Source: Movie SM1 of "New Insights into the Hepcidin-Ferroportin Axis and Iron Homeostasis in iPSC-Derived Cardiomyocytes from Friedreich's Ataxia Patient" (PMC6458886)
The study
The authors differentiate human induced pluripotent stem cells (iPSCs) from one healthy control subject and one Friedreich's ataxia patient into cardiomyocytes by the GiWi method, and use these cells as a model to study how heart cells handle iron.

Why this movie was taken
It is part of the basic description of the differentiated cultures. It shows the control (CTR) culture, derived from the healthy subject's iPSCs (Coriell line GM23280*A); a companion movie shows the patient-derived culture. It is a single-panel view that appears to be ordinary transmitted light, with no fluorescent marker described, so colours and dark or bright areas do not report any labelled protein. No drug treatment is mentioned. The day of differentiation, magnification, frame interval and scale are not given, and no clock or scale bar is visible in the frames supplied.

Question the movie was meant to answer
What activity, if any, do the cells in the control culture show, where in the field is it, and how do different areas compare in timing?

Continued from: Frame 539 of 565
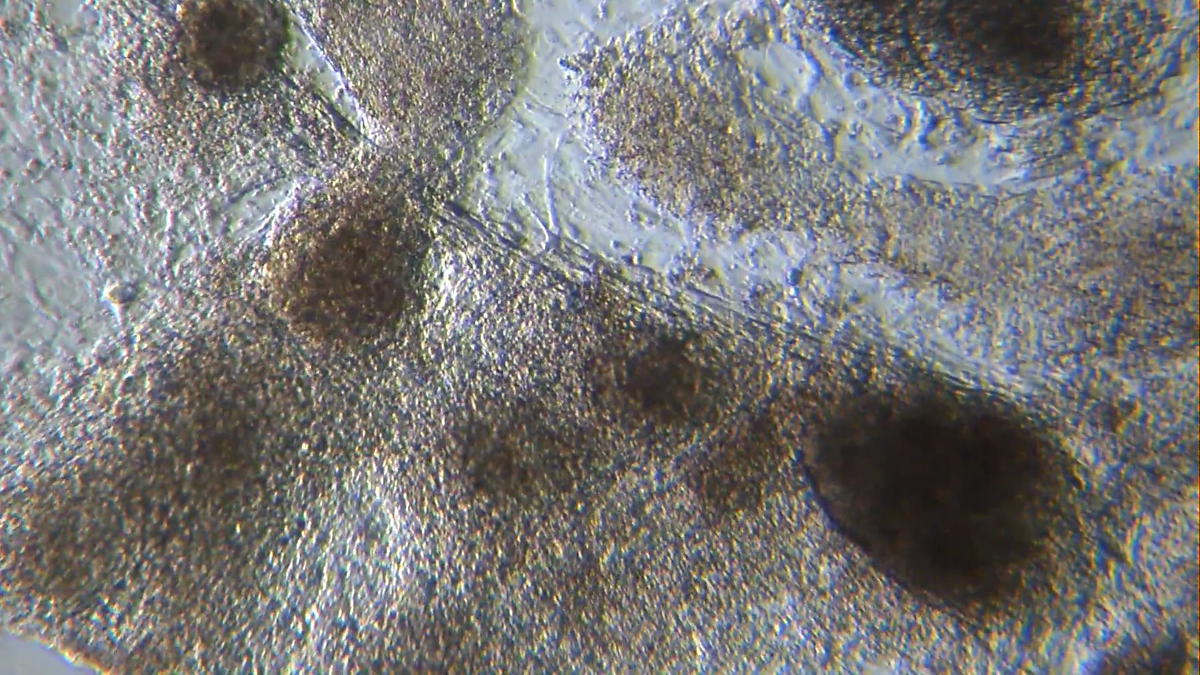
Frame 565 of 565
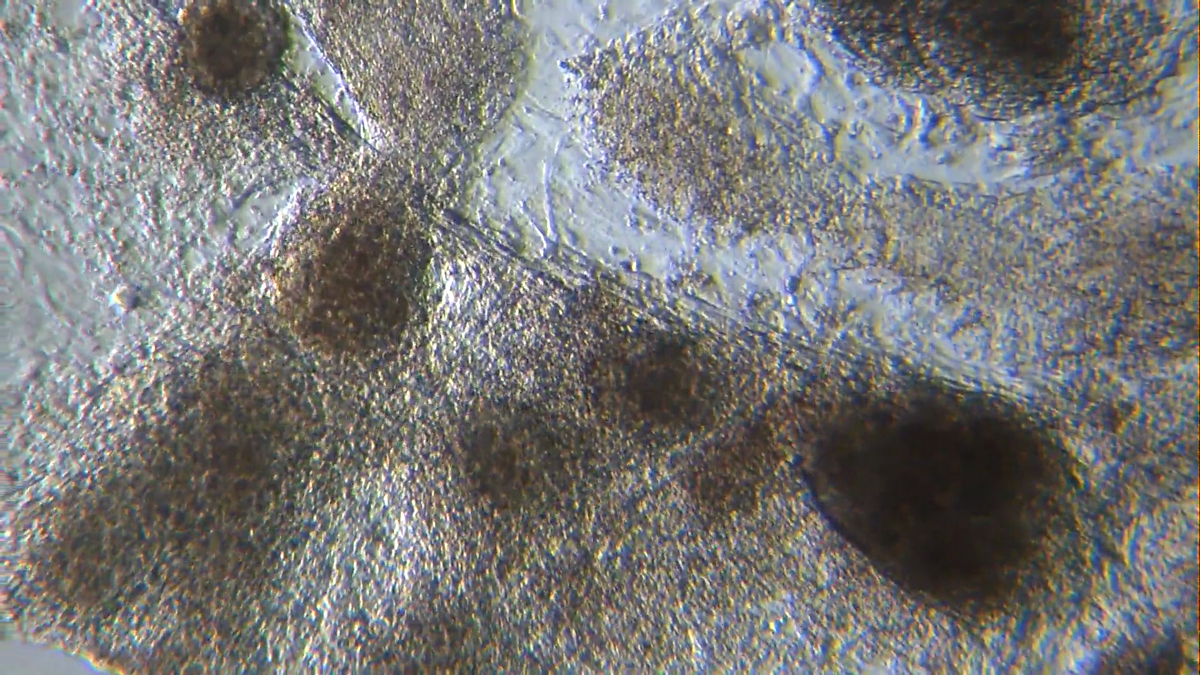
The left-hand mat rests and then contracts again. Its cells hold still through frame 558, barely stir at 559, are about a third drawn in by 561 and about nine-tenths by 565, with the outer end pulled back, the junction mound narrowed and the stalked cell tilted. Such rapid shortening after a long pause again fits threshold being reached and calcium release engaging coupled sarcomeres nearly together.

The previous onset was near frame 513, so this cycle lasted about 46 frames. The shorter cycles of 43 and 40 frames just before it were therefore not the start of a sustained speeding-up.

The corded edge beside the largest mound and the central mounds move toward the compacting middle of the sheet, the lobe across the thin ground is pulled only slightly, and the far-edge mound begins to move a frame or two after the mat. The control culture thus ends as it began, with one rhythm shared by several contracting regions; which cells pace it remains unresolved. Recording stops before this beat relaxes.

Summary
The control culture beats spontaneously as a sheet that moves most at the left-hand mat, probably because electrically coupled cardiomyocytes there and in the neighbouring tissue contract together among non-muscle cells. These cells probably reach threshold, release calcium, shorten, then clear the calcium and re-extend; neither voltage nor calcium was recorded. The first contraction begins near frame 12, is nearly complete by 18, holds to about 27, is half recoiled near 30 and gives way to rest.

There are twelve complete beats and the start of a thirteenth near frame 559. Onsets are 46–47 frames apart until about 430, then 43 and 40 frames apart, and finally about 46. Each twitch lasts about 22 frames, with equal extent throughout. Resting tissue at 137, 241, 331 and 421 closely matches the first frames, showing no visible contracture or detachment. Recording ends during contraction at 565.

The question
The movie shows rhythmic contraction and where it lies. The mat travels furthest and loses about 8% of its projected area per beat, but the tissue between it and the central mounds loses most, about 13%. Tissue around the central mounds and along the cords loses about 5–6%, so these cells probably contract too. The thin layer beside the mat, the thin ground outside the cords and the separated lobe are stretched, and the junction mound and stalked cell deform without compacting, so these are probably pulled.

All regions keep one rhythm with small offsets. Shortening is half complete in the mat's core about one frame before the central mounds and two before the tissue along the cords. The dark mound at the field's far edge starts a frame or two after the mat and relaxes about four frames before it. The order suggests excitation spreading from the mat's side, but differing stiffness could contribute. The movie cannot locate the pacemaker or give beats per minute without a frame interval.

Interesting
First, the far-edge mound lets go while the mat is still mostly shortened, at every complete beat. A passively towed mound should follow the mat, so it probably has its own contracting cells, triggered in step. I am confident of the early release, less so of its cause, because its movement is small. Calcium or voltage imaging of both regions, with the thin ground between them cut, would test it.

Second, between about frames 430 and 513 the pause shortens while the twitch stays the same. Pacemaker cells may have reached threshold sooner. I am confident of the frame counts but not of the cause, since frames lost during rest would look the same. Timestamped recording with voltage imaging, then blocking pacemaker current or sodium-calcium exchange, would test this.

Third, the mat's main recoil is almost as fast as its shortening, but the last tenth settles slowly. Residual calcium or viscoelastic matrix could cause that tail. The two-part course recurs at every complete beat. Simultaneous calcium and motion recording, with SERCA partly inhibited or passive stretch and release applied, would separate them.

The largest mound's dark body also barely deforms although the tissue beside it moves nearly half as far as the mat. It may be non-muscle, uncoupled, or too thick or stiff; troponin T and connexin 43 staining would help distinguish these.

